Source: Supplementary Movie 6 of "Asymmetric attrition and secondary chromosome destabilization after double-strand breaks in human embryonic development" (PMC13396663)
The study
The authors inject Cas9 protein with guide RNA into thawed human zygotes at the two-pronuclear (2PN) stage to cut chosen chromosomes, film the embryos with a live DNA dye, then separate the cells and karyotype them to relate what is seen at division to chromosome content.

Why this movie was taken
It serves as the control for culture conditions, staining and imaging (listed as embryo 4). Whether this embryo was also injected with Cas9 is not clear from the text. One grey channel shows DNA, stained with a SPY-DNA dye (SPY650 according to the results text; the methods also mention SPY555). Light-sheet microscopy at 37 °C and 5% CO2; each frame is a maximum projection of a deconvolved stack (2 µm steps over 200 µm), taken every 5-15 min. Signal from some surrounding cumulus cells was subtracted. Single panel; the printed clock runs from 7.4 to 47.3 h, its zero point not stated. No scale bar is visible in the two frames seen.

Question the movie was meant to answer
How do nuclei and chromosomes behave over time in an embryo kept under these staining and imaging conditions, and when do divisions occur?

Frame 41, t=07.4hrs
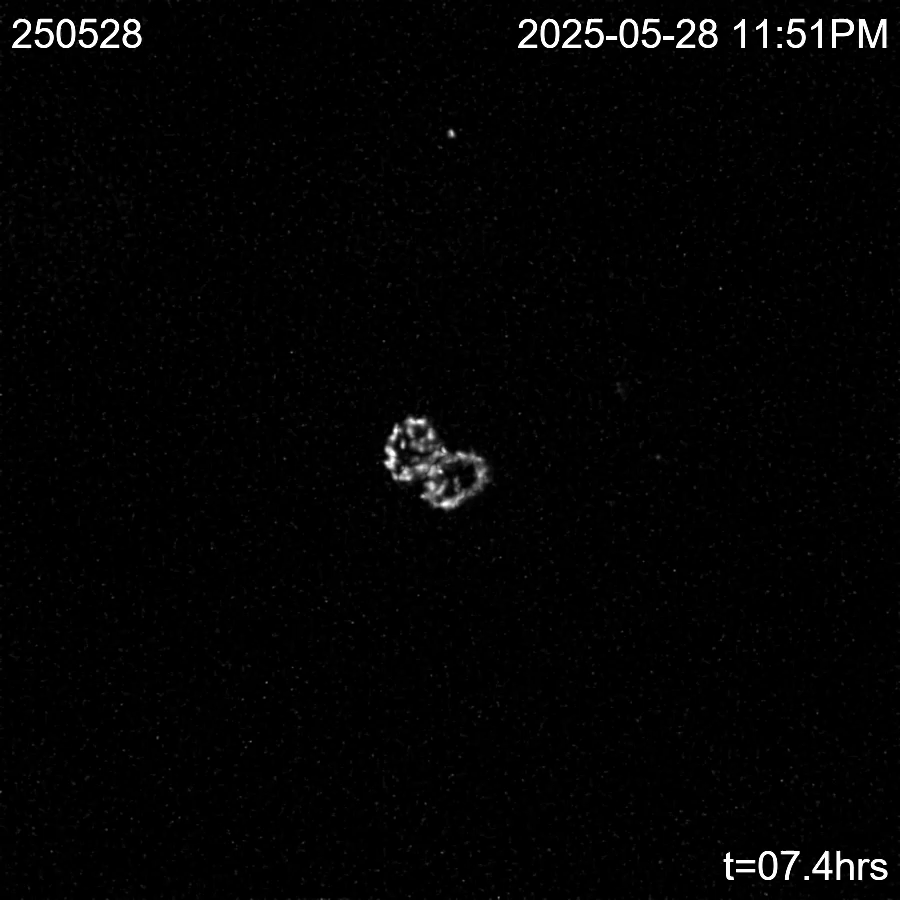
The zygote is in anaphase of its first mitosis, drawing two sets of chromosomes apart; the dye shows only DNA, so spindle, cytoplasm and zona are unseen. At 7.4 h the sets form two rings that touch at one edge. Chromosomes in human mitosis often sit as a ring around the spindle axis, so an obliquely viewed spindle would look like this.

Earlier frames show how it got here. Until 4.9 h the DNA is a broad, finely textured mass that brightens as dye loads. Within 10 minutes it becomes two compact clusters side by side, probably the parental genomes just released by pronuclear envelope breakdown. They merge by 5.5 h into one disc of separate rods with arms pointing outward, presumably a metaphase plate facing the viewer. The disc holds until 6.9 h, turns into many short rods at about 7.0 h as sister chromatids part, and resolves into overlapping rings at 7.2 h.

Breakdown to anaphase thus took about two hours, close to the 130 minutes from breakdown to spindle elongation reported in human zygotes [PMC11199590]. No straggler is visible, though the rings' overlap could hide one. A faint DNA patch present from the start is probably polar-body DNA; a more distant, compact speck may be cumulus remnant.

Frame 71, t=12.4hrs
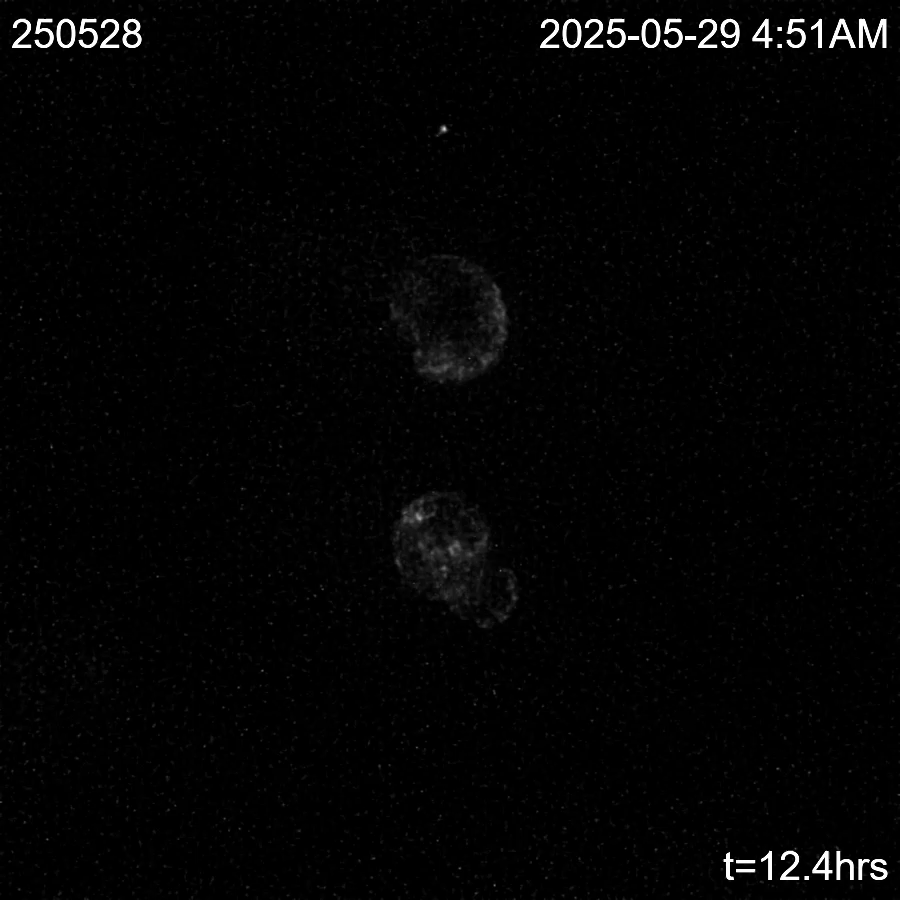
The zygote completes its first nuclear division, and its two daughter cells, presumably already separated, are now in interphase. The chromosome rings lie fully apart at 7.5 h; their spacing then doubles within 10 minutes and exceeds fourfold by 8.2 h, as spindle elongation and cell separation would produce. Between 7.7 and 8.2 h both sets dim and gain rounded outlines, fitting decondensation and envelope reassembly. No bridge or straggler lies between them.

One daughter reassembles its DNA unevenly. Its set is already lobed at 7.7-7.9 h, and by 8.4 h a small rounded compartment sits beside the main nucleus. A third, smaller ring shows on another side at 10.2-10.7 h. Chromosomes probably lay too far apart at the spindle pole to be wrapped in one envelope; in human zygotes, unfocused poles are associated with multinucleation at the two-cell stage [PMC11199590]. The sister forms one main nucleus that keeps a notch and, at first, a pointed bump.

Until 12.4 h the nuclei swell and stay faint, presumably through nuclear import. The pair swings around together with the faint patch seen before division, as expected of polar-body DNA inside the zona, while the compact speck hardly moves and probably lies outside.

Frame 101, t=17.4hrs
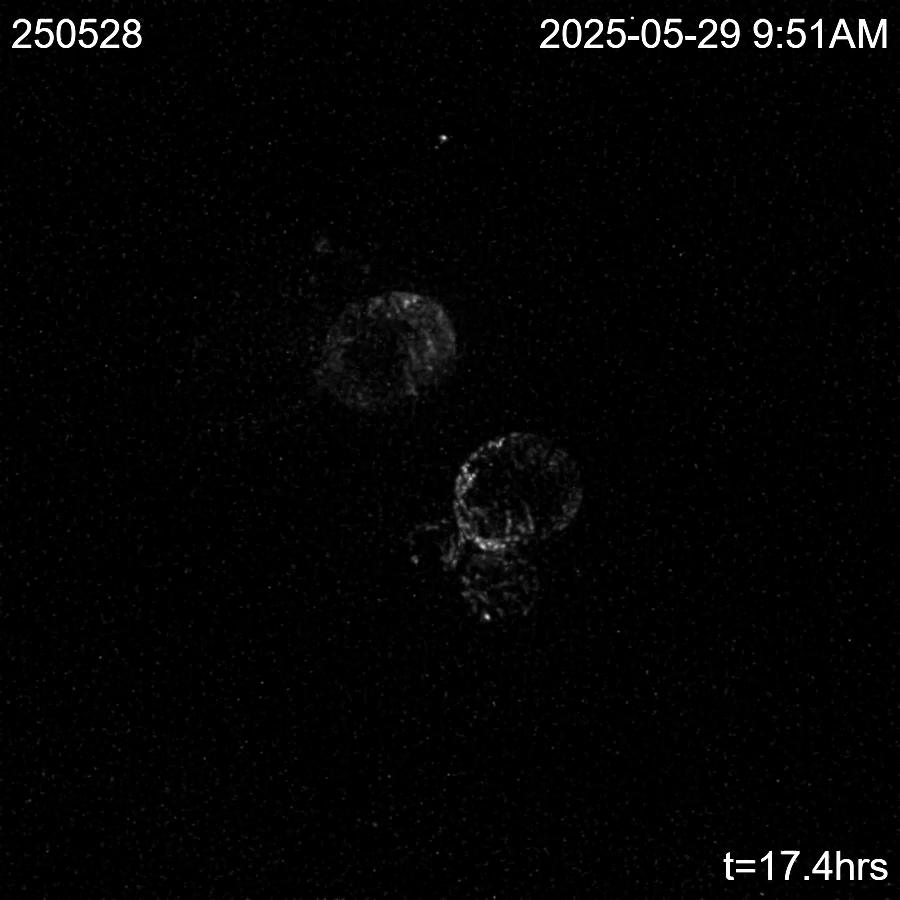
Both daughter cells remain in interphase, but the multinucleated sister appears to be moving ahead in its cycle. Its main nucleus changes little until about 15 h, then swells and loses DNA from its centre, leaving chromatin mostly along the envelope. The second compartment also enlarges and has its own rounded, speckled outline, which favours a separate nucleus over a bud, though projection could hide a connection. The third, smaller compartment comes back into view from about 15.7 h and is a clear ring by 16.7 h. It was already seen at 10.2-10.7 h, so the embryo's rotation probably hid it in between. The three compartments thus persist through interphase, fitting chromosomes enclosed separately after the first mitosis.

By 17.4 h this cell's chromatin forms brighter, sharper strands in all three compartments, probably early condensation in late G2 or prophase, although better optical positioning could contribute. The other sister fills out its notch but keeps diffuse chromatin, suggesting the two cycles are out of step. No division is visible.

A faint patch emerges from behind the other sister's nucleus at about 13 h. It is probably the patch that was present before the first division, which favours polar-body DNA over a micronucleus.

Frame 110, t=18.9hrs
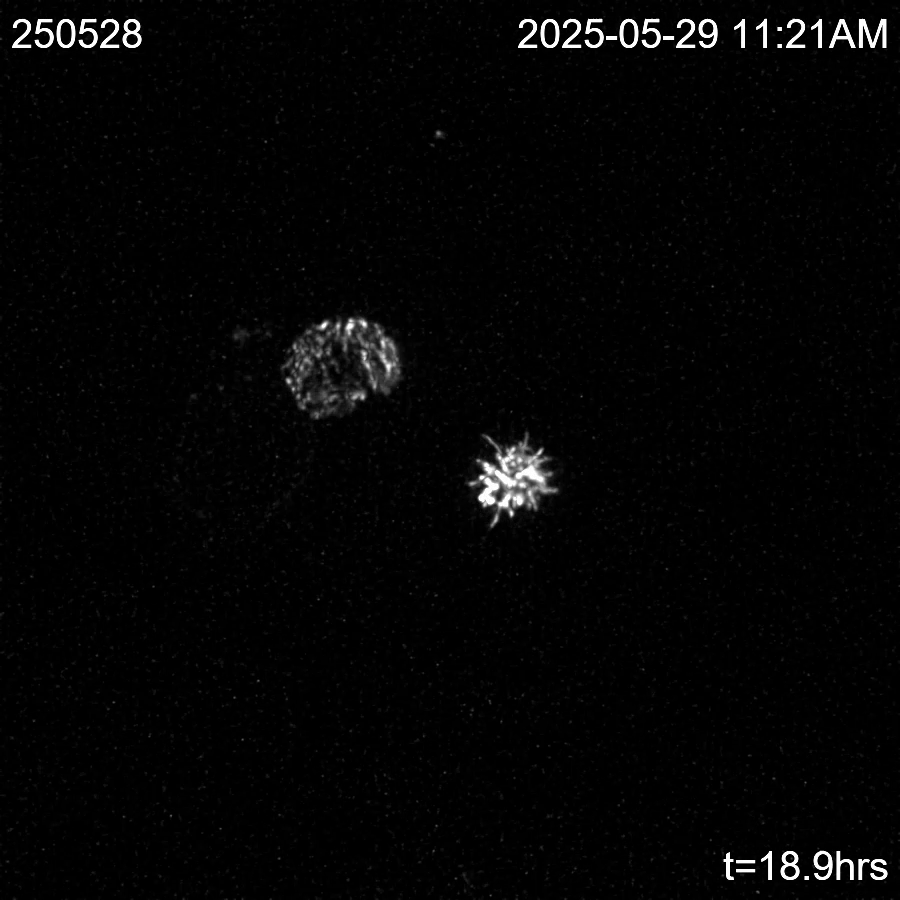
The more advanced sister has entered its second mitosis and is in prometaphase at 18.9 h, confirming that its sharp strands at 17.4 h were early condensation. By 18.0 h its chromatin has become distinct threads, mostly lining the envelope, in the main nucleus and both smaller compartments together. Ten minutes later all three rounded outlines are gone and three separate compact clusters lie side by side. The compartments were therefore separate packages, and they broke down almost at once, as expected when they share one cytoplasm and one mitotic signal. At 18.4 h the clusters have joined into one mass with a small group still trailing, and this group soon joins a rosette with arms radiating outward, probably because microtubules hold centromeres inward while arms are pushed out. No chromosomes are visibly left behind, though projection could hide a stray. Others have seen multinucleated human two-cell blastomeres often become mononucleated after the second mitosis [PMC11199590]. No metaphase plate or anaphase is seen.

The other sister follows: its chromatin stays diffuse until about 18.4 h, then condenses into bright short strands as the nucleus shrinks, suggesting late prophase, perhaps close to envelope breakdown.

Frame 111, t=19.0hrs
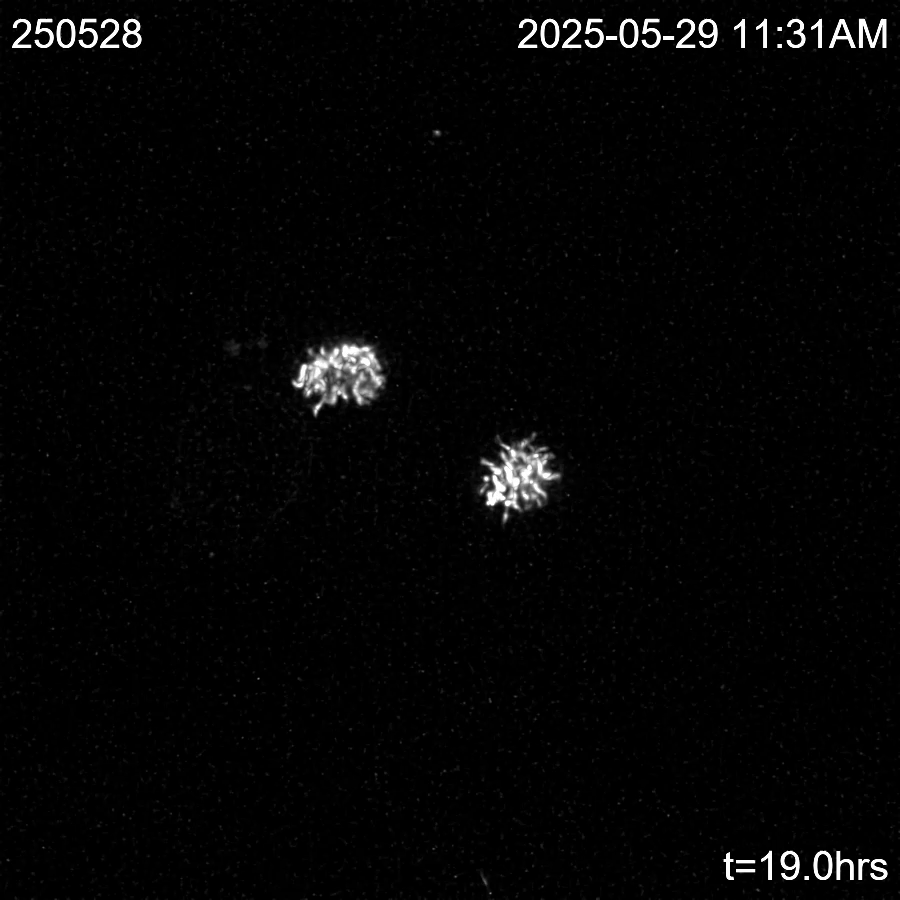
The lagging sister has now most likely broken down its nuclear envelope and joined its partner in prometaphase. Within about 10 minutes its smooth, round outline gives way to a ragged cluster about a quarter narrower, and its fine strands become bright, separate, partly bent rods, one of them projecting outward. The chromosomes still form a crescent around a DNA-poor centre, probably because they started along the envelope and are now being drawn inward by spindle microtubules, perhaps helped by actin. Its breakdown falls between 18.9 and 19.0 h, about 40 to 60 minutes after the other cell's.

The leading sister stays in prometaphase: its rosette loosens slightly and individual arms are easier to tell apart, but no plate has formed, so chromosomes are probably still attaching and congressing.

The faint patch beside the lagging cell remains dim and separate while that cell condenses, which fits polar-body DNA better than a micronucleus, though micronuclear DNA can condense out of step.

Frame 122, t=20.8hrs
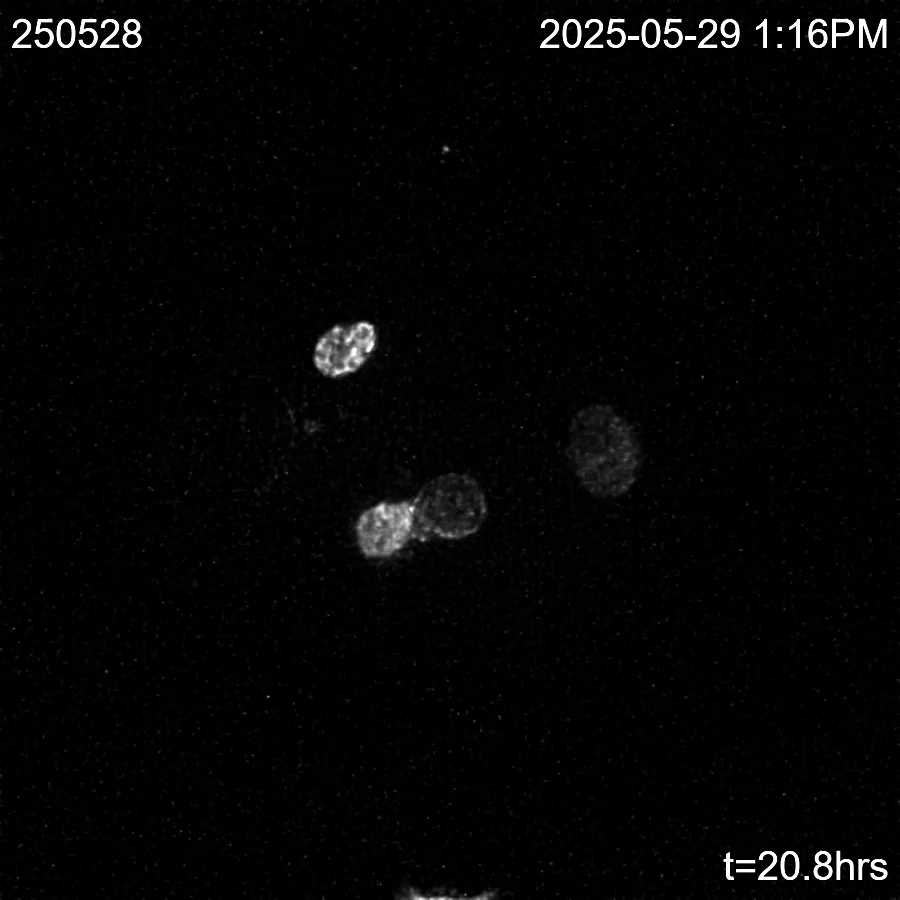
Both blastomeres have completed their second mitosis, and the embryo now has four main nuclei, one presumably in each of four cells. Within 1 h 45 min the prometaphase clusters have become smooth-edged interphase nuclei, so plate formation, anaphase and envelope reassembly all fall in this unseen gap.

The nuclei differ in how far they have rebuilt. Two are large and dim, with diffuse chromatin, and lie on either side of the leading cell's former position, so they are probably its daughters. The other two are smaller and brighter, one still coarsely clumped and notched, and probably come from the lagging cell. The cells would then have kept their asynchrony, though imaging depth could also affect brightness.

A faint DNA-rimmed bulge and bright points lie between one dim nucleus and its brighter neighbour. They could be a nuclear lobe, a micronucleus or a chromatin bridge, or simply projection overlap, which is likelier if the two are not sisters.

If the faint patch near the upper nucleus is the earlier one, its persistence through mitosis favours polar-body DNA or cumulus remnant.

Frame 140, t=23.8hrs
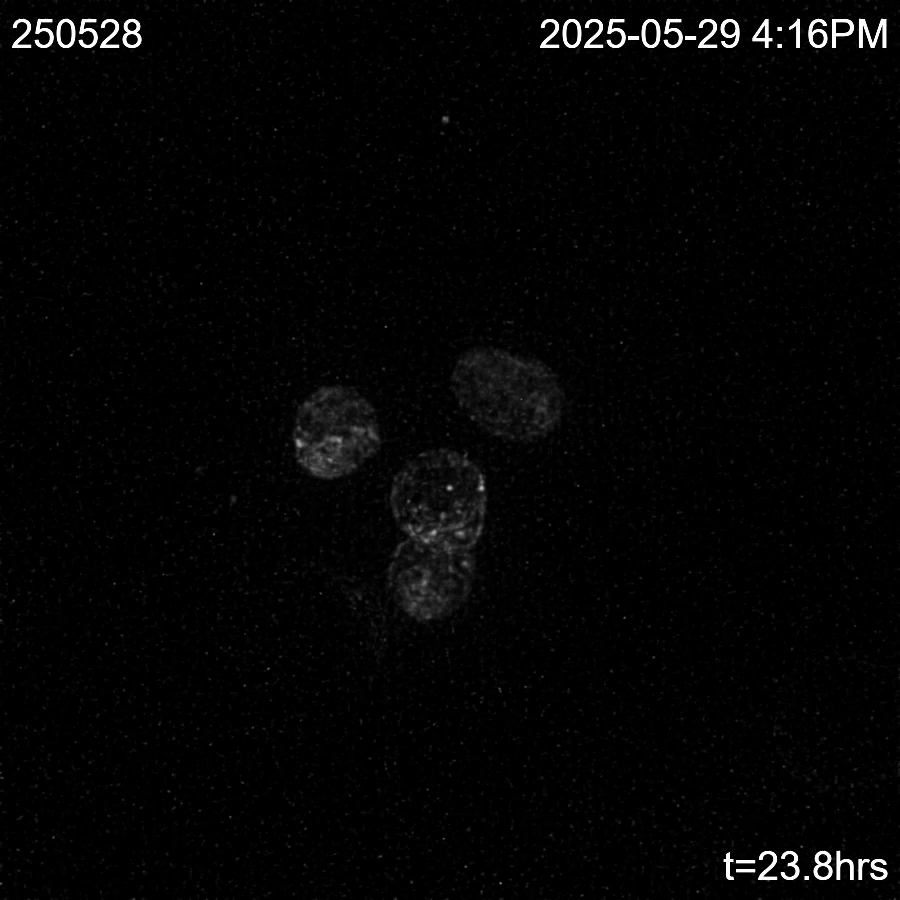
The embryo stays at four nuclei, all in interphase, and spends these three hours unpacking its chromatin and enlarging its nuclei. The two bright, smaller nuclei change fastest: within half an hour they lose their coarse clumps, round up and dim, one shedding its notch. This supports them being later out of mitosis, more than an imaging-depth effect. All four then swell slowly, probably through nuclear import, perhaps with DNA replication under way, although brightness cannot show that here.

At 21.3 h the lower nucleus separates in projection from its dim neighbour, and the DNA-rimmed bulge stays with the dim one. This corrects my bridge suggestion: the bulge is a lobe or an adjoining micronucleus. Renewed overlap then hides whether it is absorbed. That nucleus also keeps a few bright points, possibly compact heterochromatin.

The formerly notched nucleus develops unequal halves by 22.8 h, perhaps an envelope fold, overlapping lobes or unevenly packed chromatin. The nuclei also draw closer in projection, probably because the embryo rotates or its cells rearrange.

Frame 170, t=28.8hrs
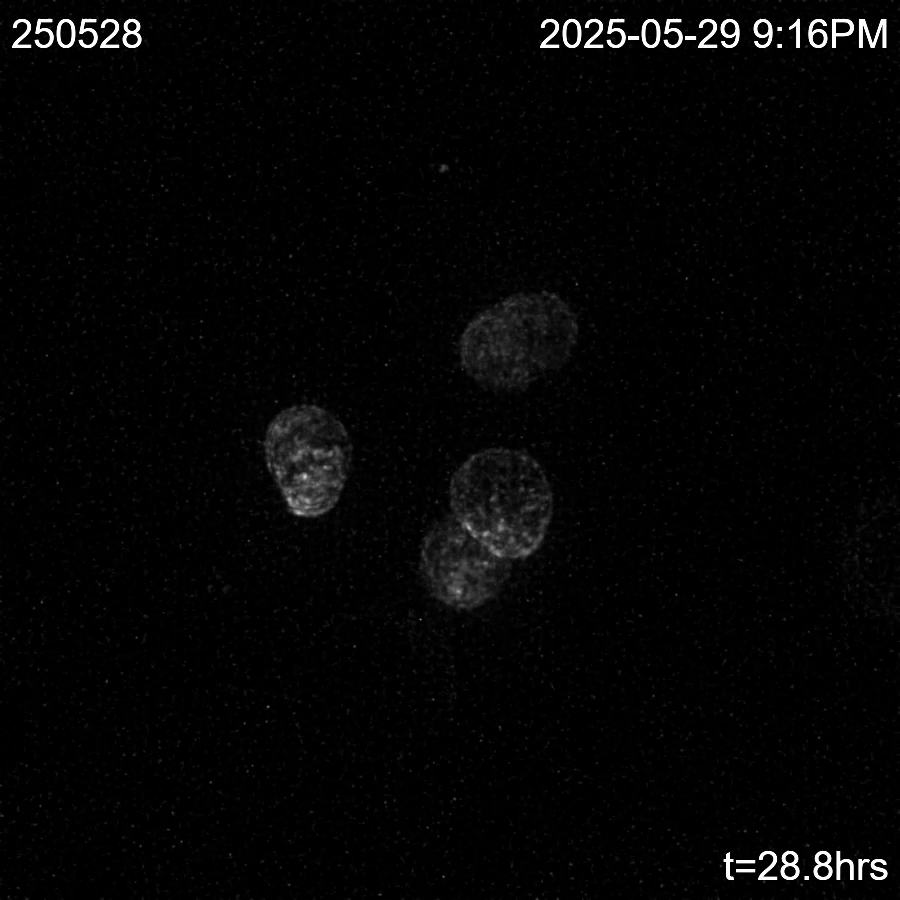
All four cells remain in interphase, now roughly eight hours or more after the second mitosis. They are probably replicating DNA or moving into G2, although DNA brightness cannot separate these phases. The central and lower nuclei still enlarge slightly, but none resolves into the sharp threads that preceded the last division.

The central nucleus keeps a few bright points until about 26.6 h, loses them by about 27 h and takes on a finer speckle with a clear chromatin rim. This suggests its compact chromatin dispersed, though rotation could contribute. Its outline is now smoothly round, so the earlier bulge was either absorbed or is hidden by overlap.

The formerly notched nucleus lengthens and tapers into a narrower, brighter end with a shoulder by 28.8 h. This favours a lobe or closely apposed small nucleus over uneven packing alone, while a fold remains possible. The large dim nucleus also shows shallow indentations, so irregular nuclear shape is not confined to one cell. It drifts away from the others, probably through embryo rotation or movement within its cell.

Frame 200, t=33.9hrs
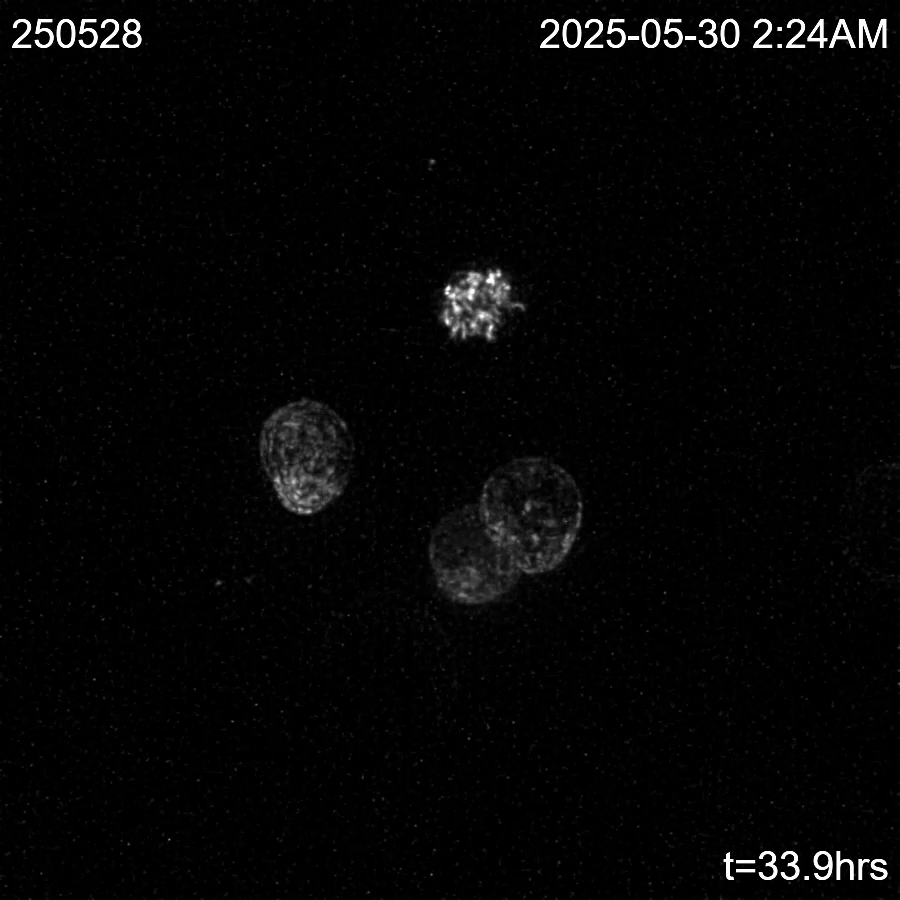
The embryo has begun its third round of mitosis, with one of the four cells in prometaphase. In the upper nucleus, one of the leading cell's probable daughters, chromatin coarsens by 32.3 h, forms strands along the envelope around an emptying centre by 33.1 h, and becomes bright short threads inside a still rounded outline at 33.8 h. Ten minutes later a compact cluster of bright rods about two-thirds as wide has replaced it, so the envelope broke down between 33.8 and 33.9 h. Condensation thus built up over more than an hour, while the collapse that follows breakdown took minutes. One chromosome or arm sticks out sideways, probably not yet drawn in by spindle microtubules; no plate has formed.

The central nucleus, its probable sister, has chromatin along its rim and a few brighter strands, but no sharp threads, so it is probably still in interphase. A lobe shows on it from about 30.1 to 32.4 h, so the earlier bulge was more likely hidden than absorbed.

The other two nuclei also stay in interphase. The tapered one briefly shows brighter clumps around 31.4 h, then returns to fine texture while keeping its narrow end. The leading lineage thus supplies the first cell to divide.

